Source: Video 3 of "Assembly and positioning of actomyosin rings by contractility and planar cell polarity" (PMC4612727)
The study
The authors film actin in the notochord, a single file of 40 post-mitotic cells that lengthen along the anterior-posterior axis of the embryo. They use drugs, a polarity mutant and physical modelling to ask what sets the position of the circumferential actomyosin ring in the basal (outer) cortex of each cell.

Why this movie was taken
It is part of the tests of myosin II function. Embryos with elongated notochord cells, which before treatment have a cortical actin ring and a circumferential constriction at the equator, are kept for a long time in blebbistatin, a myosin II ATPase inhibitor (100 µM in the methods). Cells express mCherry-UtrCH, which binds actin filaments (shown in grey, single panel). The paper calls the cell ends facing neighbouring cells the lateral domains. Confocal maximum projection, one frame every 15 s; printed clock from 0 to 90.5 min. Whether clock zero is the moment of drug addition is not stated. Anterior is left in the matching figure. The scale bar is unlabelled here (10 µm in the figure).

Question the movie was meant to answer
How do cortical actin distribution and cell outline behave over time during prolonged myosin II inhibition?

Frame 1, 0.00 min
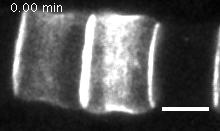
The notochord here is a file of cells joined end to end, and each cell lengthens along the embryo's axis while its outer, basal cortex resists widening. Actin filaments line both this cortex and the lateral domains where neighbours meet. In the basal cortex, myosin II normally pulls on filaments gathered in a belt around the equator. The resulting hoop tension can indent the cell there, and probably helps turn internal pressure into lengthening. Blebbistatin blocks myosin's ATPase but leaves actin able to assemble, so the movie can ask whether motor activity is needed to hold the belt in place, and to hold the indentation.

The belt is still present: in the brightest cell UtrCH marks a broad, patchy actin band around mid-cell, which shows as thickened cortex where the band passes over the cell's two edges. Its constriction is shallow, with one edge dipping slightly at the band and the other nearly flat. Because clock zero may not be drug addition, some relaxation could already have occurred. The left-hand neighbour has a fainter band, and the cell to the right is almost dark, probably through mosaic expression of the probe, so brightness cannot be compared between cells as actin content. The lateral domains are strongly labelled, and the contact between the two labelled cells probably combines both cortices.

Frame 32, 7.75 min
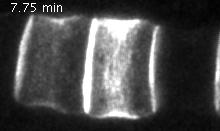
The actin belt stays close to the equator over these eight minutes, but its filaments reorganise and one margin begins to give way. In the brightest cell, the broad UtrCH patches across the face of the belt give way from about 2.5 min to finer streaks, many running around the circumference. The margin facing away from the left-hand neighbour retreats by about 0.7 µm after 4 min, in a cell 14 µm long, so the belt becomes narrower and slightly off-centre. Actin also builds up at one basal edge in a wedge that tapers into the belt, deepest at about 3-5 min. Filament turnover and local flow could both produce this, since blebbistatin spares assembly; in untreated cells, equatorial actin is replaced with a half-time near one minute (PMC3913557).

The constriction persists. The brightest cell keeps its shallow dip on one edge while the edge under the wedge stays nearly flat, so local actin amount does not predict indentation. The left-hand neighbour's outline actually notches inward more sharply at its band from about 4 min, even as the band across its face fades, perhaps partly through bleaching. Some hoop tension therefore probably remains, from incompletely inhibited myosin or from crosslinked actin that slackens slowly, although rotation of the cell could also expose an existing notch.

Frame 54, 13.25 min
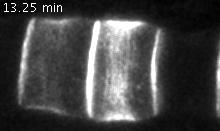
The hoop constriction is now slackening while the actin belt stays near the equator. In the brightest cell, the inward arch of the dipped basal edge is clear until about 9.5 min, then flattens gradually until the edge is nearly straight, and the cell's equatorial diameter grows by about 0.4 µm. The left-hand neighbour's notch and its opposite edge also become shallower. Flattening in both cells makes rotation alone a less likely explanation; falling myosin tension, with internal pressure pushing the softened cortex outward, would fit.

Actin in the belt keeps remodelling, but the belt moves little in this interval: its margin away from the neighbour creeps only a further 0.2 µm or so toward the shared contact. Much of the indentation is therefore lost with hardly any change in belt position. The wedge at the other edge had largely thinned by 9.5 min into a layer against the cortex, so that build-up was transient. Across the face, patches and circumferential streaks keep changing without spreading toward the lateral domains, whose labelling persists. Crosslinking, or continued local assembly balanced by turnover, could hold the belt there with little motor activity, though how completely myosin is inhibited is unknown.

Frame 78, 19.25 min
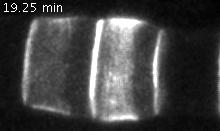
The basal cortex keeps yielding as hoop tension falls. In the left-hand neighbour, the notch has almost gone by 19.25 min and the opposite basal edge has straightened, extending the relaxation described earlier. The brightest cell bows outward under its actin-rich edge, while its other edge stays nearly straight. It also becomes wider at the equator, by about 0.5 µm, and about 0.3 µm shorter. Internal pressure acting on a less contractile cortex would explain this: a belt that no longer resists widening lets the cell round up at the cost of length.

The actin belt persists but loosens. In the brightest cell, circumferential streaks give way to a more even band, filling in on the side toward the left-hand neighbour while the other margin stays distinct and edges slightly inward. The neighbour's faint actin also lies mostly in its left half, and there it begins to gain signal from about 16-18 min, against the trend expected from bleaching. With anterior probably left, this hints at an anterior bias of the belt, perhaps from weakened equatorial positioning, though the shift is still small. The dense layer at the brightest cell's edge thickens and thins by about a micrometre, consistent with continuing turnover.

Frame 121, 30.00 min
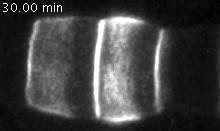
The basal cortex has now passed from relaxed to bulging. In the brightest cell, the edge that was indented at the start and had flattened bows outward from about 22-23 min, and the opposite edge is more convex too. Both bulges lie where actin is dense, so filaments without enough motor-driven hoop tension apparently cannot resist internal pressure. Since clock zero, this cell has widened at the equator from about 21.1 to 22.7 µm and shortened from 14.0 to 13.1 µm, the reverse of normal elongation; untreated cells lengthen by 39% in 45 min (PMC3913557). The left-hand neighbour's corner, where its far lateral domain meets the basal cortex, also rounds by 30 min.

The belt is moving off-centre. In the brightest cell, its margin facing away from the neighbour retreats by about a further micrometre, leaving a broader actin-poor zone, while dense actin at both edges now almost reaches the shared contact and patches across the face coarsen into a mesh of less aligned filaments. The neighbour's left half gains about a quarter more UtrCH signal, peaking at about 26 min, while its actin-poor zone stays dim. Bleaching cannot produce such a gain, so filaments are being assembled or gathered on the left, probably anterior, side. Myosin activity probably helps keep the belt equatorial and aligned, though the belt has not dispersed.

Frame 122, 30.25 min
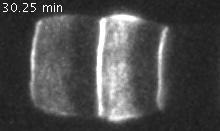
The notochord cells most likely did not change this much in 15 s; the movie probably skips time here. Both labelled cells and all their lateral domains shift together while the cell lengths hold, and the background brightens abruptly across the field, as if one recording ended and another began, with a pause the clock does not record. One other blebbistatin movie of the study breaks at exactly this clock time.

The actin belts have moved in a single step. Their margins facing the actin-poor zones lie about 1 µm closer to the left, probably anterior, lateral domain in both cells, several minutes' worth at the rate seen just before. Continued drift during the pause would explain a step in both cells, although a slight roll could add to it, so no rate can be taken from it.

The basal edges also look different at once: in the brightest cell, one bulge is more dome-shaped, and the other peaks nearer the contact with the left-hand neighbour. The actin mesh across its face is rearranged all along the belt. Turnover over a few unrecorded minutes would be enough for this, so it is not evidence of sudden relaxation. The bias itself survives the altered view, with an actin-poor zone beyond it in both cells, which makes it less likely to be a quirk of one viewing angle.

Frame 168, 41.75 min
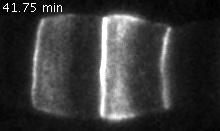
The actin belts keep creeping toward the left, probably anterior, lateral domain in both labelled cells. In the brightest cell, the margin facing the actin-poor zone moves from about 6.1 to 5.4 µm from the shared contact, and in the left-hand neighbour from about 7.2 to 6.3 µm from its far domain. The edge stays distinct as it moves, so actin is still confined without the cell's original hoop constriction, but its confinement is no longer tied to the equator. The drift is a few nanometres per second at most, far slower than the 30-40 nm/s flow of filaments toward the equator in untreated cells (PMC3913557), so it probably reflects a slow change in where filaments are kept rather than one set being carried along. The brightest cell's coarse patches become finer by about 36 min, then the middle of the face dims while streaks remain nearer both basal edges.

The basal bulge follows the actin: the brightest cell widens slightly beside the shared contact, narrows slightly at the equator, and tapers toward its far lateral domain. That domain becomes the main site of shape change: one end swings outward, mostly by 34 min, and from about 38 min its middle bows into the brightest cell. Unequal pressure or tension between neighbours could bend it, but roll could contribute. The left-hand neighbour keeps its outline, so this bending is local.

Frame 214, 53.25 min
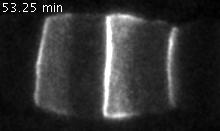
The actin belts keep retreating and now lie against the left, probably anterior, lateral domain of each labelled cell. In the brightest cell, the margin toward the actin-poor zone moves from about 5.4 to 4.6 µm from the shared contact and blurs, while the mesh still has patches at about 45 min, then becomes finer and fainter, most clearly after 49 min. The neighbour's margin also moves, from about 6.3 to 5.9 µm. Dense actin persists along both basal edges beside the shared contact. The brightest cell's band loses roughly a third of its signal while the outer lateral domains of both cells barely dim, so bleaching accounts for little of this; net filament loss, or transfer into the already very bright contact, is more likely.

The basal bulges have stopped growing and both flatten toward mid-cell, leaving the cell widest beside the contact, where its actin now lies. The lateral domains still reshape: the contact between the two labelled cells bows slightly into the brightest cell from about 47 min, while the kink in its far domain smooths into an arc. The bending is therefore no longer local to the far domain. Shifting pressure or tension differences between neighbours could bend both, though slight roll could contribute.

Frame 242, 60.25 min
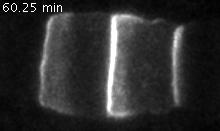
The brightest cell's actin belt continues to contract toward the left, probably anterior, lateral domain. Its margin draws from about 4.6 to 3.9 µm from the shared contact, mostly by 57 min, and the band loses about a quarter of its signal, so the actin-poor zone widens. The dense actin along both basal edges shortens by about a micrometre the same way. Simple bleaching should dim the band without moving its margin, and the far lateral domain of this cell does not dim, so filament loss at that margin or slow cortical flow toward the contact is more likely. The neighbour's band narrows too, from about 5.9 to 5.2 µm, while fading only slightly. The retreat is therefore shared by both cells and toward the same side, which points to a common polarity cue rather than an accident of one cell; the brightest cell is simply further along.

The actin-poor basal cortex also becomes uneven: along one edge, a faint ripple deepens into a notch and small bump just beyond the dense actin. Pressure on weak cortex, or buckling of slack surface, could cause this. The shared contact loses its slight bow into the brightest cell, so that bowing was reversible, as expected if tension or pressure differences fluctuate between neighbours.

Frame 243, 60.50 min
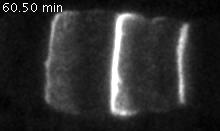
The notochord cells most likely crossed a gap between recordings here rather than changing within 15 s. All the lateral domains jump together, although this time the background does not brighten. The jump comes 121 frames after the one at 30.25 min, exactly the length of the first stretch, which suggests consecutive recordings joined end to end, so the clock may omit time at each. The shared contact moves less than the outer domains, so the brightest cell appears about 0.5 µm longer and its neighbour correspondingly shorter.

The state reached earlier survives. The brightest cell's actin remains against its left, probably anterior, lateral domain, with dense stubs along both basal edges and the notch and bump still beyond one of them. The neighbour keeps its faint, left-biased band.

Across the brightest cell's face, the belt is dimmer and narrower along much of the contact, clearest now near one basal corner, and the stub along one edge is about a micrometre shorter. A small actin-rich bump projects from the contact into this cell, and its far domain kinks slightly. Belt actin may have continued to collapse toward the contact during an unrecorded pause. The two outer domains change brightness in opposite directions, however, so a changed focus or slight roll is also involved and no rate can be inferred.

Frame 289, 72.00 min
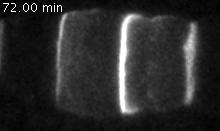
The brightest cell's actin belt has now almost vanished from its basal face, ending as short stubs where both basal edges meet the left, probably anterior, contact. The last broad patch, near one basal corner, shrinks toward the contact and is essentially gone by about 70 min, while both stubs shorten. Filaments may be flowing into the contact or disassembling beside it; the contact is too bright to show any gain. A few faint actin specks and a thin circumferential trace appear at mid-face from about 65-70 min, too weak to call a belt.

The neighbour's band narrows a little more, then loses its edge by 72 min: its face becomes nearly even because the band dims while the formerly actin-poor zone brightens. Bleaching cannot brighten that zone, so basal actin is probably evening out across the face, although scattered light or new probe could contribute.

The actin-poor basal cortex keeps its notch, and the bump beyond broadens into a shallow bulge, consistent with pressure on a weak cortex. The far lateral domain widens into a wedge from about 66 min, pointing into the brightest cell. This disc-shaped interface has probably tilted or bowed in depth. The brightest cell lengthens slightly as its belt disappears, while its neighbour shortens by about 0.5 µm, so the contact is displaced toward the neighbour.

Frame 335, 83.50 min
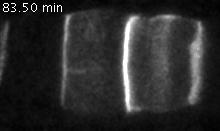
The brightest cell is now building a second actin belt at its equator, reversing the loss seen earlier. Faint, diffuse actin gathers at mid-face by about 76-78 min, then sharpens into a circumferential band centred at mid-cell by 83.5 min, with actin-poor zones on both sides. One basal edge brightens where the band crosses it. Bleaching cannot produce such a gain, and its gradual build-up makes roll less likely.

The old stubs still sit at the contact and shorten further. The new belt therefore probably recruits or assembles filaments locally, rather than the old belt sliding back. An equatorial cue thus seems to outlast the first belt. Returning myosin activity could also contribute: at such doses blebbistatin precipitates and its effective concentration falls over about two hours (PMC4886532).

The basal cortex bulges smoothly under the new band, so accumulated actin does not yet mean effective constriction. The contact bows toward the left-hand neighbour, and the brightest cell lengthens by about 0.5 µm as that neighbour shortens by a similar amount. The neighbour forms no clear belt. Instead a straight actin-rich line grows along its long axis from its far lateral domain after about 78 min, its fainter end reaching mid-cell by 83.5 min. It could be a longitudinal bundle, since filaments oriented this way leave the lateral domains in untreated cells (PMC3913557), or a fold in a cortex being shortened.

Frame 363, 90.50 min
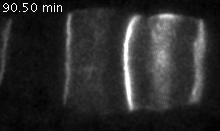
The brightest cell's second actin belt is strengthening in place at the equator. UtrCH signal climbs steadily, by about 40% at the peak, most clearly after about 87 min, while both margins stay nearly fixed. By 90.5 min, the band has dense patches across the face and a bright cap where it crosses one basal edge. Local assembly or capture of filaments fits better than drift from the contact: the intervening cortex stays actin-poor, and one old stub there has almost disappeared by about 87 min.

The basal cortex still domes outward under the cap, so actin can re-form a positioned belt without visible constriction. Whether myosin remains inhibited this late is unknown; residual or recovering activity could help gather filaments without yet producing enough hoop tension to indent the cell.

The contact stays bowed into the left-hand neighbour, which loses about another half micrometre of length, and the wedge in the opposite domain dims and becomes less pointed, so the lateral domains remain deformable. The neighbour's longitudinal line, about 8 µm long at 85 min, parts from the far domain at about 87 min and then fades, leaving diffuse mid-cell actin but no convincing belt; belt recovery is therefore shown in only one cell.

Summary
Notochord cells lengthen end to end while an equatorial actomyosin belt in the basal cortex provides hoop tension against internal pressure. At 0 min, UtrCH marks this belt and a shallow indentation. Under blebbistatin, the indentation slackened from about 9.5 min and was nearly gone by 19.25 min. By 30 min the basal cortex bulged where actin was dense, and the brightest cell had become about 1.6 µm wider at the equator and 0.9 µm shorter, as expected if pressure outweighed weakened tension. Meanwhile the belt's margin retreated toward the left, probably anterior, lateral domain in both labelled cells: in the brightest cell it lay about 9.3 µm from the shared contact at 0 min, 7.2 at 30.00, 5.4 at 41.75 and 3.9 at 60.25 min. By 72 min only short basal stubs remained there, while the neighbour's narrowing band faded into an even signal. From about 76 min the brightest cell gathered a second belt at its equator, which strengthened to 90.5 min while the basal cortex over it domed outward. Over the whole movie this cell regained length, reaching about 15.2 µm, while the neighbour shortened to about 13.0 µm, so the pair did not elongate.

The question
The movie answers partly. During prolonged inhibition, the constriction disappears (0 versus 19.25 min) and the basal cortex bulges (30 min). The belt begins a slow retreat within the first eight minutes and moves steadily off-centre rather than dispersing (19.25 to 60.25 min). It then vanishes at the contact in one cell (60.50 to 72 min), and a new equatorial belt forms there without indentation (83.5 to 90.5 min). Myosin activity therefore probably maintains indentation and equatorial position, while actin can still form a bounded band. Untreated cells lengthen by 39% in 45 min and blebbistatin-treated ones by 12% (PMC3913557); the two cells here did not lengthen at all in that time. Both cells show the retreat, but only one shows a clear new belt. There is no untreated control in this movie, myosin activity was not measured, clock zero is uncertain, and the jumps at 30.25 and 60.50 min probably hide time.

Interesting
1. The second belt arises at the equator, separate from the old stubs. A positional cue may outlast the first belt, or inhibitor may be weakening, since blebbistatin precipitates at such doses (PMC4886532). The gain is convincing, its cause is not. In the study's longer blebbistatin movie, two further cells regain an actin band after the first one retreats. Test: refresh blebbistatin or use a more soluble analogue, image myosin alongside actin, and photoconvert old actin to see whether it enters the new belt.

2. The first belt keeps a bounded margin that retreats toward the same side in both cells, and in the cells of the study's two other blebbistatin movies. Filaments may flow there, or disassemble at the margin. I am sure of the direction, unsure of the mechanism. Myosin light chain stays enriched anteriorly in blebbistatin (PMC4417934), which could bias actin that way. Test: track actin speckles and use FRAP, in controls and in a polarity mutant, to see whether the direction depends on planar polarity.

3. The lateral domains bow, straighten and bow again (41.75, 60.25, 90.50 min), and late in the movie the brightest cell gains length as its neighbour loses it. Neighbours may differ in pressure or tension as cortices weaken. I am moderately sure, since roll or tilt could contribute. Test: three-dimensional imaging with a membrane marker, and laser ablation of one cell's basal cortex.

